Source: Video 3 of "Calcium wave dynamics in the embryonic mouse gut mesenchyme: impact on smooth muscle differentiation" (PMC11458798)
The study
The authors image calcium activity in the mesenchyme of guts dissected from mouse embryos, use drugs to find which molecules it depends on, and test whether it matters for smooth muscle differentiation.

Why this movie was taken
It is one of a set of drug tests on E12.5 midgut. The drug here is nifedipine, 10 µM, a blocker of L-type calcium channels (CaV1.2), added to the dish under the microscope. The gut comes from a Ht-PA::Cre x GCaMP6f embryo chosen for expressing the calcium sensor GCaMP6f in the mesenchyme; grey levels show its fluorescence, brighter when calcium rises. The gut is held in agarose at about 36.5 °C. Single panel, opening with a title card; a label names the drug condition and a clock gives min:sec, reading 06:10 in the last frame. Scale bar 50 µm. The methods give 2 images per second on a confocal microscope; the interval between frames in this file is not stated.

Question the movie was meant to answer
Does nifedipine change calcium activity in the E12.5 midgut, and if so, how and how soon?

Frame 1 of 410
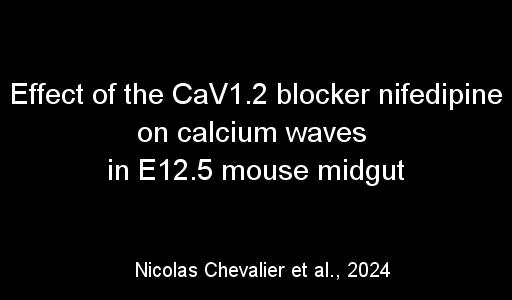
The system is the wall of an E12.5 mouse midgut: an epithelial tube wrapped in mesenchyme, some of whose cells are beginning to become smooth muscle, with neural crest cells colonising the wall to form the enteric nervous system. Ht-PA::Cre usually targets neural crest, but this embryo was chosen because its mesenchyme carries GCaMP6f, so the signal should mainly report cytosolic calcium there.

In mature gut muscle, depolarisation opens L-type CaV1.2 channels, calcium enters, and current passing through gap junctions brings neighbouring cells to threshold. Stores in the endoplasmic reticulum can add calcium through IP3 or ryanodine receptors, and pumps then restore the low resting level. Embryonic mesenchyme may use the same machinery before it can contract strongly, but that is what needs testing.

Nifedipine blocks L-type entry. If waves depend on CaV1.2, they should fail soon after the drug diffuses into the tissue. If store release and intercellular messengers suffice, waves should persist; isolated flashes without spread would suggest that L-type current is needed mainly for propagation.

The tissue's state is still unknown, because this frame is only the title card. The baseline rhythm and extent of activity before nifedipine must come first, as any drug effect will be judged against them.

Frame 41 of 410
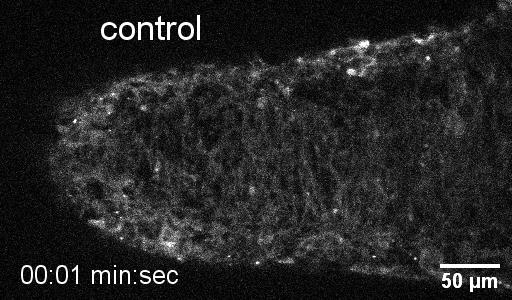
The midgut mesenchyme is at or near rest one second into the untreated control. GCaMP6f is dim and patchy throughout the wall, with no band or cluster of neighbouring cells lit together as a travelling wave would require. A single moment cannot separate a quiet tissue from one between waves.

The signal is strongest in the outer wall and weaker toward the middle, where faint striations run across the gut's long axis. These may be elongated cells aligning around the circumference as circular muscle precursors, though no muscle marker is shown.

A few cells and spots near the outer edge are much brighter. They could be cells with raised calcium, cells expressing more sensor, or labelled crest derivatives or debris; only brightening and fading over time would identify calcium activity. Pumps and closed channels probably keep calcium low in most cells, so this serves as a provisional resting level, with the control rhythm still to be established.

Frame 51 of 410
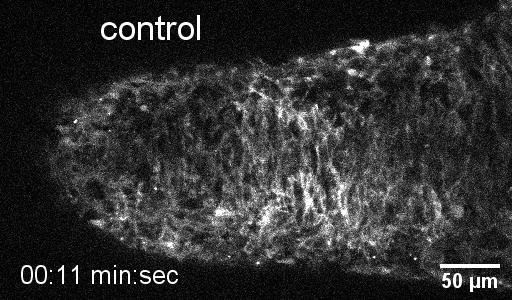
The mesenchyme now fires spontaneously, so the earlier quiet was a pause before activity. It stays near rest until 6 s, when one cell brightens, possibly an initiator. By 7–8 s a cluster around it is strongly lit across roughly 100 µm of gut, but this first event stalls there and is already fading at 9–10 s.

At 11 s a much broader activation appears. Within one second GCaMP6f rises from the cluster's side facing away from the blunt end out to the far limit of the view, nearly 200 µm of wall that was at rest at 10 s. Either the fading cluster set it off, at close to 200 µm per second, or it is a separate wave arriving from beyond the view; one moment cannot decide.

Many lit cells are elongated across the gut's long axis, supporting the idea of circumferentially aligned muscle precursors. The outer-edge bright spots largely persist, so they need not belong to the event. Gap-junction current opening CaV1.2 could carry it, as could IP3-driven store release. The wall does not visibly constrict. This is the first control event for judging nifedipine.

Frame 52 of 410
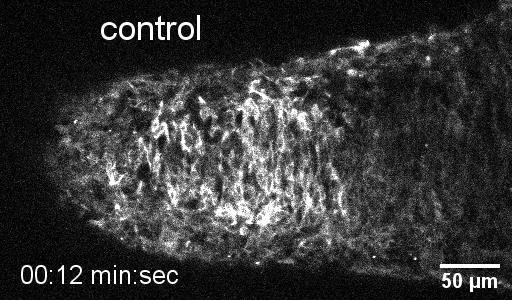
The wave is now moving toward the blunt end. Within about one second, GCaMP6f rises in elongated and branched cells across roughly 100–130 µm of wall nearer the blunt end, and the central band becomes more densely lit, while the cells farthest from the blunt end fall by half or more. Recovery at the far side as new cells fire at the near side is what a front coming from beyond the view would leave, so this is probably a separate wave from the local cluster of 7–8 s, whose cells it now re-excites within seconds.

If one front crossed that distance, it travelled near 100 µm per second or faster. An IP3-receptor-driven wave in fly wing discs runs below 1 µm per second (PMC4980486), while early contraction waves in chick gut move at about 90–120 µm per second (PMC5319669), so this speed leans toward electrical spread through gap junctions with CaV1.2 opening. Near-simultaneous firing at separate sites could also produce it. Recruitment is uneven, with bright cells beside dark gaps, perhaps unlabelled or inactive neighbours. The wall still does not visibly constrict.

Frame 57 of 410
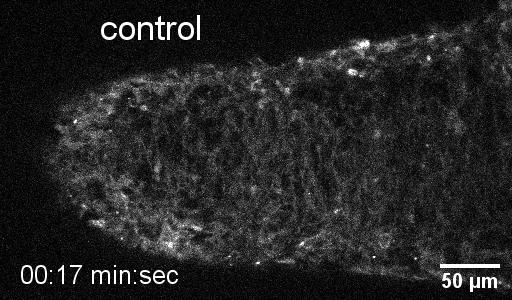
The mesenchyme recovers from its first full wave, with calcium falling across the active band over about three seconds. At 13 s the far side has dimmed most while cells nearer the blunt end are still strongly lit; by 14 s the mean rise has dropped from about 70% at 12 s to 25%, and by 16–17 s the wall is close to rest. This order fits a front that came from the far side and ended near the blunt end.

Channel closure probably stops entry while SERCA and plasma-membrane extrusion clear calcium; the trace cannot separate them. One rounded cell flares at 13–14 s, as the band wanes, and is back to rest by 16 s. It may respond to the wave with a delay, or be a different cell type firing on its own.

Bright outer-edge spots persist, so they probably do not report this wave. The control now has one local event and one complete wave, but no interval between waves yet.

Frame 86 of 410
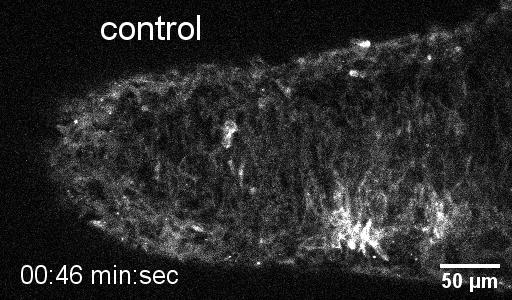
The mesenchyme fires a second full wave at 32–33 s, about 21 s after the first. The tissue is quiet at 31 s; at 32 s GCaMP6f rises over the wall farther from the blunt end, at 33 s the wave has crossed some 150 µm toward the blunt end, and by 36 s most cells are near rest. It comes without any visible local build-up, so it probably began outside the view. Before it there was only local activity: small groups near both edges at about 20–24 s, and an elongated cell near the blunt end that stays bright for many seconds.

At 36 s one cell lights up where the wave has just passed. By 41 s it and probably adjoining cells are brighter, yet the signal stays local, and from 44 s a pair of cells nearer the blunt end fires too. At 46 s many elongated cells around the first site and out to the far limit of the view rise together, much as at 32 s. A third wave is therefore beginning about 14 s after the second. The local cluster may be triggering it, or a front may be arriving from beyond and sweeping over the cluster.

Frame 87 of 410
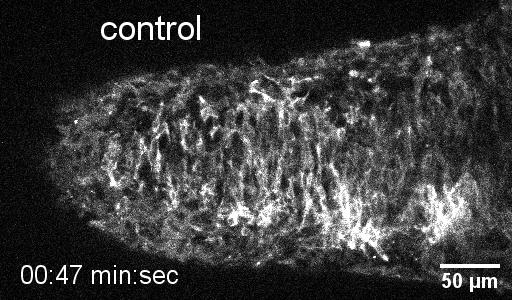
The third control wave sweeps toward the blunt end. Within about one second, GCaMP6f rises in elongated cells through some 200 µm of wall between the first cluster and the blunt end, most of which was at rest at 46 s. The cluster farther along the gut also widens, while the first stays bright. The mean rise is close to 90%, the strongest so far.

The direction matches the two previous waves, so this stretch is probably driven repeatedly from the same side. Ten seconds of local firing preceded it, but the wave at 32 s had none in view, so a slow local build-up is not required. A single front would need about 200 µm per second; starting also from the separate active pair, about 100 µm per second would suffice. Either favours electrical spread through gap junctions, probably with CaV1.2 opening, over slow messenger diffusion.

Most active cells lie across the gut axis, like circular muscle precursors, but branched cells near one edge also light up and may be another mesenchymal type. The blunt tip remains largely quiet, and the wall does not visibly constrict.

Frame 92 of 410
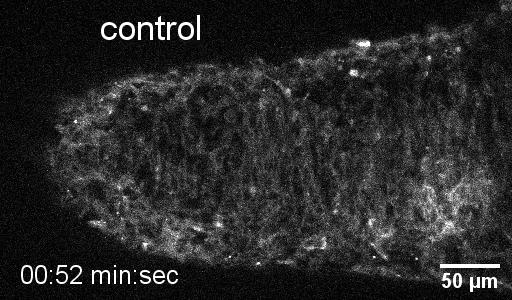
The mesenchyme ends its third control wave, with calcium clearing in different cells at very different rates. The cells recruited en masse at 47 s hold through 48 s, fall by about half at 49 s and are near rest by 50–51 s. The early cluster, active since about 36–41 s, also falls at 49–50 s. The cluster farther along the gut peaks at 48–49 s, is still strong at 50 s, and is about half-recovered at 52 s. A brief transient fits a short burst of channel opening during propagation; the longer ones suggest sustained entry or store release, or slower clearance.

Two rounded cells light up at 48 s, just as the band begins to wane. The one nearest the blunt end dims within a second; the other peaks at 49 s and is gone by 51–52 s. This second cell stands where a rounded cell flared late in the first wave, so these cells, perhaps a different type, probably respond to the wave with a delay of a second or two. The wall still does not visibly constrict.

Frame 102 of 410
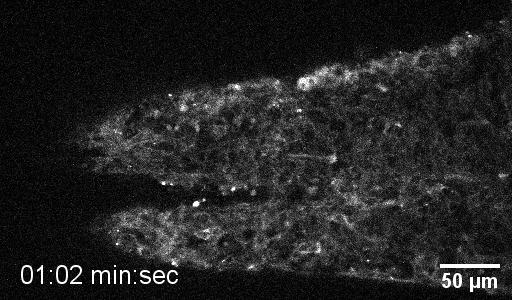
The mesenchyme completes its third control wave and returns to rest: the cluster farthest from the blunt end, still raised at 52 s, has cleared by 54 s, and no new group fires through 57 s. Pumps have therefore restored resting calcium everywhere in view before any treatment.

From 58 s the optical section passes through different tissue, so changes in brightness between individual cells no longer measure calcium. The circumferential striations largely give way to a mesh of rounded and branched cells, and by 62 s a gap divides the blunt end into two lobes. This is too fast for remodelling; the gut probably shifted or was refocused as drug was added, since the control label has also gone. The gap may be lumen, unlabelled epithelium or a space between cut flaps.

No wave is evident at 62 s, but with waves at about 11, 32 and 46 s, spaced 21 and 14 s apart, a pause this long is normal. It cannot yet be credited to nifedipine, which would also need time to diffuse in.

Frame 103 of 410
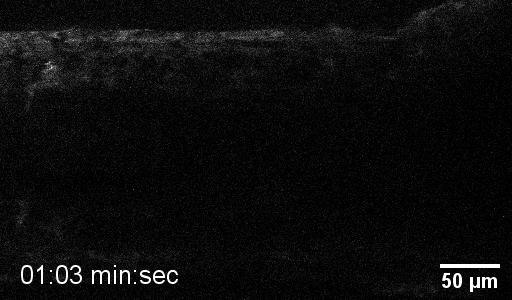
The midgut gives no readable calcium response here, because in one second the gut has shifted or the focus has moved again. The two lobes of wall seen at 62 s are replaced by a thin lit strip along one edge of the gut and an almost dark interior, and the outline itself has changed. Nifedipine could not do this: blocking CaV1.2 can stop transients, but cells with closed channels would keep their resting GCaMP6f signal and their positions. The darkness is therefore not a fall in calcium.

The plane may now cut deeper, catching the outer mesenchyme edge-on around epithelium that lacks the sensor, or it may simply lie largely outside the labelled tissue. Faint streaks in the strip run along the gut, possibly outer-layer cells in profile.

This supports the handling explanation for the changes since 58 s. The drug comparison can begin only once the wall is back in a stable view.

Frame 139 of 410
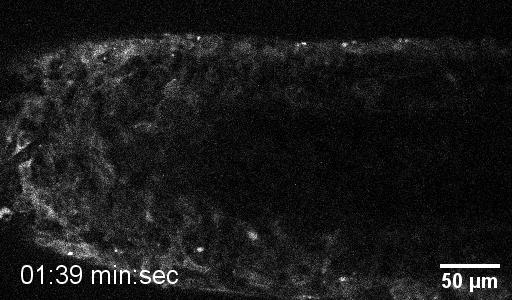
The mesenchyme is back in view at 99 s, and no wave is visible: resting GCaMP6f outlines a mesh of cells around the blunt end and along both walls, with no group of neighbours lit together. From 64 to about 97 s there was almost no tissue signal. Even cells with every CaV1.2 channel blocked keep a resting signal, so this was loss of focus or illumination, probably while nifedipine was being added, and it supports the handling explanation.

The gap matters biologically. With control waves at about 11, 32 and 46 s, one or two more could have fallen inside it unseen, so their absence is not evidence of block. Nor is it clear whether the drug is already in the dish, as no condition label is shown.

The core is dark, probably unlabelled epithelium or a plane grazing less mesenchyme, so brightness cannot be compared directly with the control. A few compact bright cells sit near the outer walls; without a time course they could be active or simply strong expressers.

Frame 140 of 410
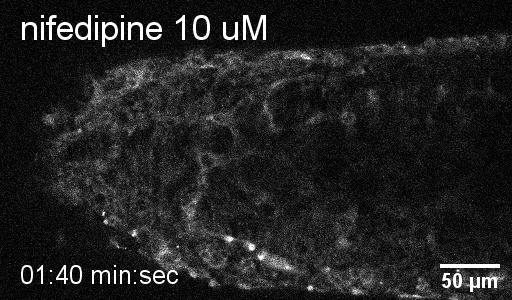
The midgut mesenchyme now enters the labelled nifedipine period, at 100 s, and shows no multicellular wave. Because the gut's outline and internal cell pattern both changed within one second, a new optical section or renewed movement explains the difference better than any response of CaV1.2, so cells that look brighter have not necessarily raised their calcium.

This section shows thin, branching strands of labelled cells around darker, rounded areas. They could be mesenchymal cells bordering unlabelled tissue or, since Ht-PA::Cre usually targets neural crest, part of the enteric crest network. A row of compact bright spots and one elongated bright cell lie along one wall; only their time course can tell calcium activity from strong expression.

The label does not show when the drug reached its channels. Nifedipine could cross 100 µm of tissue in tens of seconds, but the agarose could add minutes. With control waves 14–21 s apart, one quiet moment is not yet evidence of block.

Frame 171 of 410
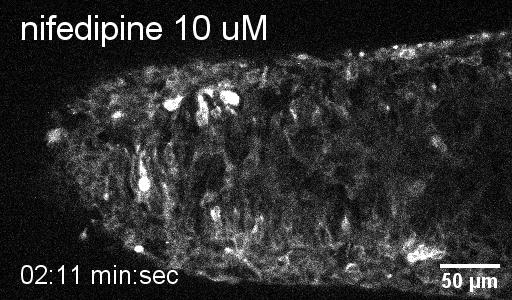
The mesenchyme still fires a coordinated event under the nifedipine label, 31 s after it appeared. The section moves repeatedly after 100 s and then drifts slowly; no wave is evident from 111 to 129 s. At 130 s a group beside one wall near the blunt end and a cluster at the opposite wall farther along light up, and at 131 s calcium rises along both walls through some 300 µm, with a few cells, one with a rounded body and thin process, flaring strongly. Persistent landmarks, including the cell at the tip, argue against a focus change as the main cause.

Cells across the gut thus still join within about a second, so enough CaV1.2 may be open, or another route may carry the signal. The mean rise is nearly 40%, against 70–90% in control waves. The middle of the wall responds least, and this plane differs from the control's, probably cutting deeper with fewer circumferential cells in the centre, so the smaller signal cannot yet be credited to channel block. The cell with a process could be mesenchymal or crest-derived.

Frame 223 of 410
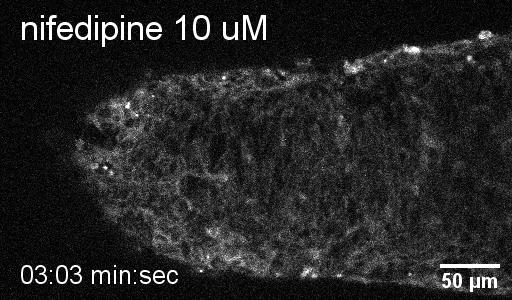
The midgut mesenchyme pauses for longer and then fires a weaker wave. The 131 s event fades over about five seconds, and the wall is quiet until 176 s, although the section drifts until about 145 s. At 177 s GCaMP6f rises along both walls from near the blunt end to the middle of the view within a second, and at 178 s the far part joins while the blunt side already falls, so this wave runs away from the blunt end. The plane is stable throughout. The interval is about 46 s, against 14–21 s in the control, and the mean rise is about 20%.

Two rounded cells near one wall flash strongly at 178 s, a second after the surrounding rise, as rounded cells did in the control, and the wall is back near rest by 183 s. Isolated activity occurs too: a compact cell fires alone at 174 s.

Weaker calcium with conduction still intact fits partial loss of L-type entry: each cell gains less calcium, yet coupled neighbours still follow. Handling or a plane with fewer muscle precursors could also contribute.

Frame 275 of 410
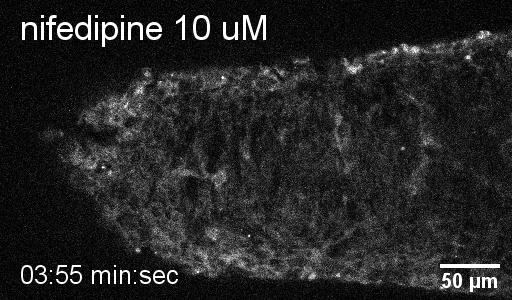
The midgut mesenchyme goes on firing weak waves under nifedipine, at about 201, 213–214 and 229–230 s. Each raises GCaMP6f along both walls through most of the view within one to two seconds and decays in three or four, with a mean rise of only 15–18%. The first comes from the far side toward the blunt end; the next two start near the blunt end and run away from it, one crossing about 250 µm in a second. Spacing returns to 13–24 s, close to the control's 14–21 s, so neither the trigger nor the spread is lost.

The optical section jumps at 190–191 s into nearly the plane of the 131 s event. The wave at 201 s is about half as strong as that one, which makes a plane difference an incomplete explanation. Resting signal is hardly changed, arguing against bleaching.

Local firing continues as well. A group at the far limit of the view is active from 185 to 189 s, and a cluster beside one wall flares at 192–195 s without spreading. Probably CaV1.2 supplies much of the calcium in each cell, while residual L-type current or another conductance still carries the wave.

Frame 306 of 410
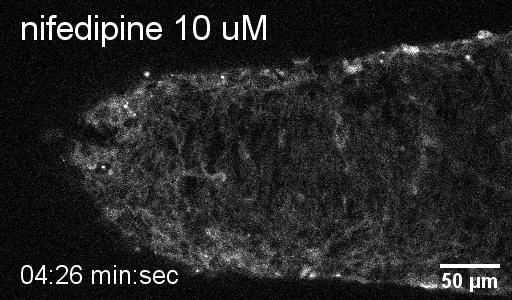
The midgut mesenchyme is now quiet between waves: after the weak wave at 230 s, none crosses the wall through 266 s, a pause of some 36 s that is longer than any interval in this control and than the last few under the drug. Calcium rises remain local. An elongated cell or small group deep in the wall is active from 244 to 249 s; at 253–257 s cells just beneath one outer wall flash, while a slender cell near the blunt end stays raised through 261 s and clears by 266 s. At 266 s a short stretch of the opposite outer edge is brighter.

No neighbours join these signals, and the view is nearly stable, so movement is not needed to explain them. They probably come from stores or from channels that nifedipine spares. A longer pause could mean the trigger is now failing more often as L-type block deepens, but chance variation in rhythm would look the same. Several cells crossing the wall hold a steady signal, so their brightness probably reflects sensor expression rather than activity.

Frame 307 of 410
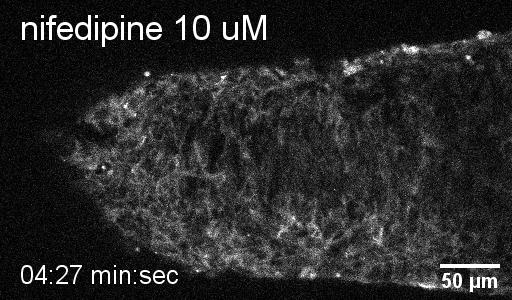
The midgut mesenchyme fires another weak wave at 267 s, about 37 s after the previous one. GCaMP6f rises within a second in cells along both walls, from near the blunt end through roughly 250 µm of gut, by about 17% on average. The tissue has not moved: the cell pattern is in register with the second before, so calcium rather than a new optical section explains the change.

Three irregular or branched cells near one wall rise most, embedded in a general increase among their neighbours. The rise is much smaller than the 70–90% of control waves and similar to the weak waves of 201–230 s, so the reduced amplitude is now consistent over several events.

Nearly three minutes after the nifedipine label appeared, cells can therefore still be recruited together. Either a fraction of CaV1.2 stays open, or another route, such as gap-junction current with a nifedipine-insensitive channel, carries the wave while L-type entry no longer adds its full share of calcium.

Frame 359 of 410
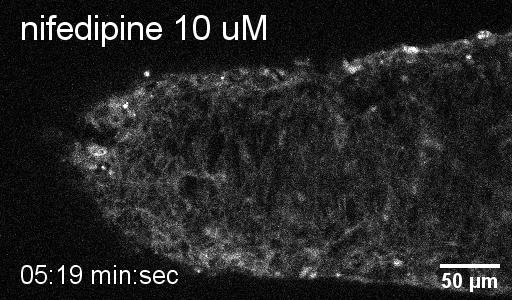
The midgut mesenchyme finishes the 267 s wave and then stays without another through 319 s. At 268 s the wave has moved on, with the far part of the wall rising as the side near the blunt end falls, and by 272 s the tissue is at rest. Rounded cells flash at 268–270 s, after the front; one occupies the same place as a rounded cell that flashed after the 178 s wave. This repeats the delayed response of rounded cells in the control, so many strong single flashes are probably followers of weak waves.

Other cells fire between waves. A slender cell lights at 275–277 s and again at 301–302 s, perhaps an intrinsic store-release cycle. Cells near the outer wall fire at about 293 s, an elongated cell lying across the gut axis at 302 s, and a group at the far limit of the view is active from 313 to 319 s. By 319 s a rounded cell at the blunt tip, with a dark centre that is probably its sensor-poor nucleus, is bright. None of these spreads. The pause of over 50 s is the longest yet, consistent with progressively failing initiation, though one interval proves little.

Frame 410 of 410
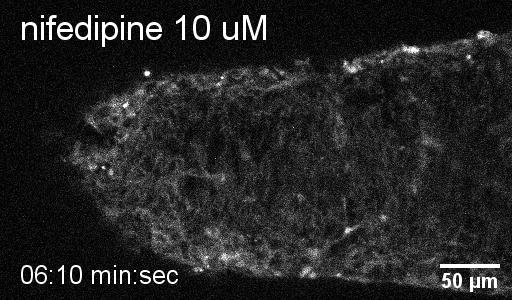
The midgut mesenchyme still conducts a weak wave late in the recording. At 328 s GCaMP6f rises over the far part of the wall, and at 329 s the wave reaches the side near the blunt end, crossing some 170 µm in a second with a mean rise of about 15%. It comes roughly 61 s after the previous wave, the longest interval seen. A group of cells deep in one wall stays active until about 335 s, and then no wave follows through 370 s.

Single cells keep firing: cells at the blunt tip at 323–326 s, and at 370 s a cell with slender processes, whose outline was faintly visible before, brightens in a stable view. No neighbours follow.

Waves are therefore weaker, and toward the end less frequent, but not abolished up to about 230 s after the nifedipine label. L-type entry probably supplies much of the calcium in each cell, with residual CaV1.2 or another conductance sustaining spread. The final 41 s of silence is too short to show extinction. A changed section and handling remain possible contributors without a vehicle control or washout.

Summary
The E12.5 midgut mesenchyme behaves as an excitable tissue: waves of calcium recruit many neighbouring cells within a second or two, probably through gap-junction current and CaV1.2 opening, before pumps restore rest. In the control, a local cluster fires and stalls at 7–10 s, then three full waves follow at about 11, 32 and 46 s, each sweeping toward the blunt end at roughly 100–200 µm per second. GCaMP6f rises by 70–90% on average across the tissue and recovers within about four to eight seconds. The wall does not visibly constrict.

From 58 to about 99 s the gut shifts or leaves focus, so its activity cannot be followed. The nifedipine label appears at 100 s. A coordinated event at 131 s raises the mean signal by nearly 40%. Weaker waves, 15–22%, then cross much of the view at about 178, 201, 214, 230, 267 and 329 s, some toward and some away from the blunt end. Single cells and small clusters also fire between waves. No wave is seen from 330 to 370 s.

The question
Partly. Activity changes after nifedipine, but coordinated waves are weakened rather than abolished. The mean rise falls from 70–90% (frames 50–55, 72–75, 86–93) to nearly 40% at 31 s after the label (frames 170–175) and about 20% or less from 77 s on (frames 217–220, 240–243, 253–256, 269–272, 307–310, 368–371). Intervals are 21 and 14 s in the control, then about 46, 24, 13, 16, 37 and 61 s. Waves may be getting rarer at the end, but other control midguts filmed in the study vary from about 15 to over 50 s. Spread is not clearly slowed. A steady resting signal argues against bleaching. The weakness of the comparison is the optical section: the drug plane differs from the control plane and probably holds fewer circumferential cells in its centre. Still, the 201 s wave is about half as strong as the 131 s event in a similar plane. True latency is unknown, because drug arrival is not marked and the handling gap (frames 98–139) hides the tissue. One gut and no vehicle or washout leave handling as a possible contributor, and later extinction cannot be judged.

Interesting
1. Amplitude and conduction come apart. Weak waves still cross about 170–250 µm in a second under nifedipine. Residual L-type current or another conductance may carry the wave while L-type entry supplies most of the calcium. T-type channels are less likely if other work applies here: they were detected in crest cells but not in the surrounding mesenchyme (PMC12876838). Sure that waves persist; the mechanism is a guess. Test with a dose series, faster imaging at a fixed plane, voltage sensors and a gap-junction blocker.

2. Rounded cells follow the waves. They flash about one to two seconds after the front, in control and under nifedipine, and some fire at the same place in more than one wave. They could be a mesenchymal subtype or crest-derived cells responding to the muscle precursors. Fairly sure of the timing, unsure of identity. Test by staining the same gut for SOX10, TUJ1, PDGFRα and αSMA.

3. Wave origin shifts. All three control waves run toward the blunt end, whereas at least four of the weak waves start nearer it. The usual pacemaking site may lie outside the view and lose dominance, or handling may have excited the cut end. Moderately sure of direction, from few waves. Test by imaging a longer segment before and after drug and vehicle.

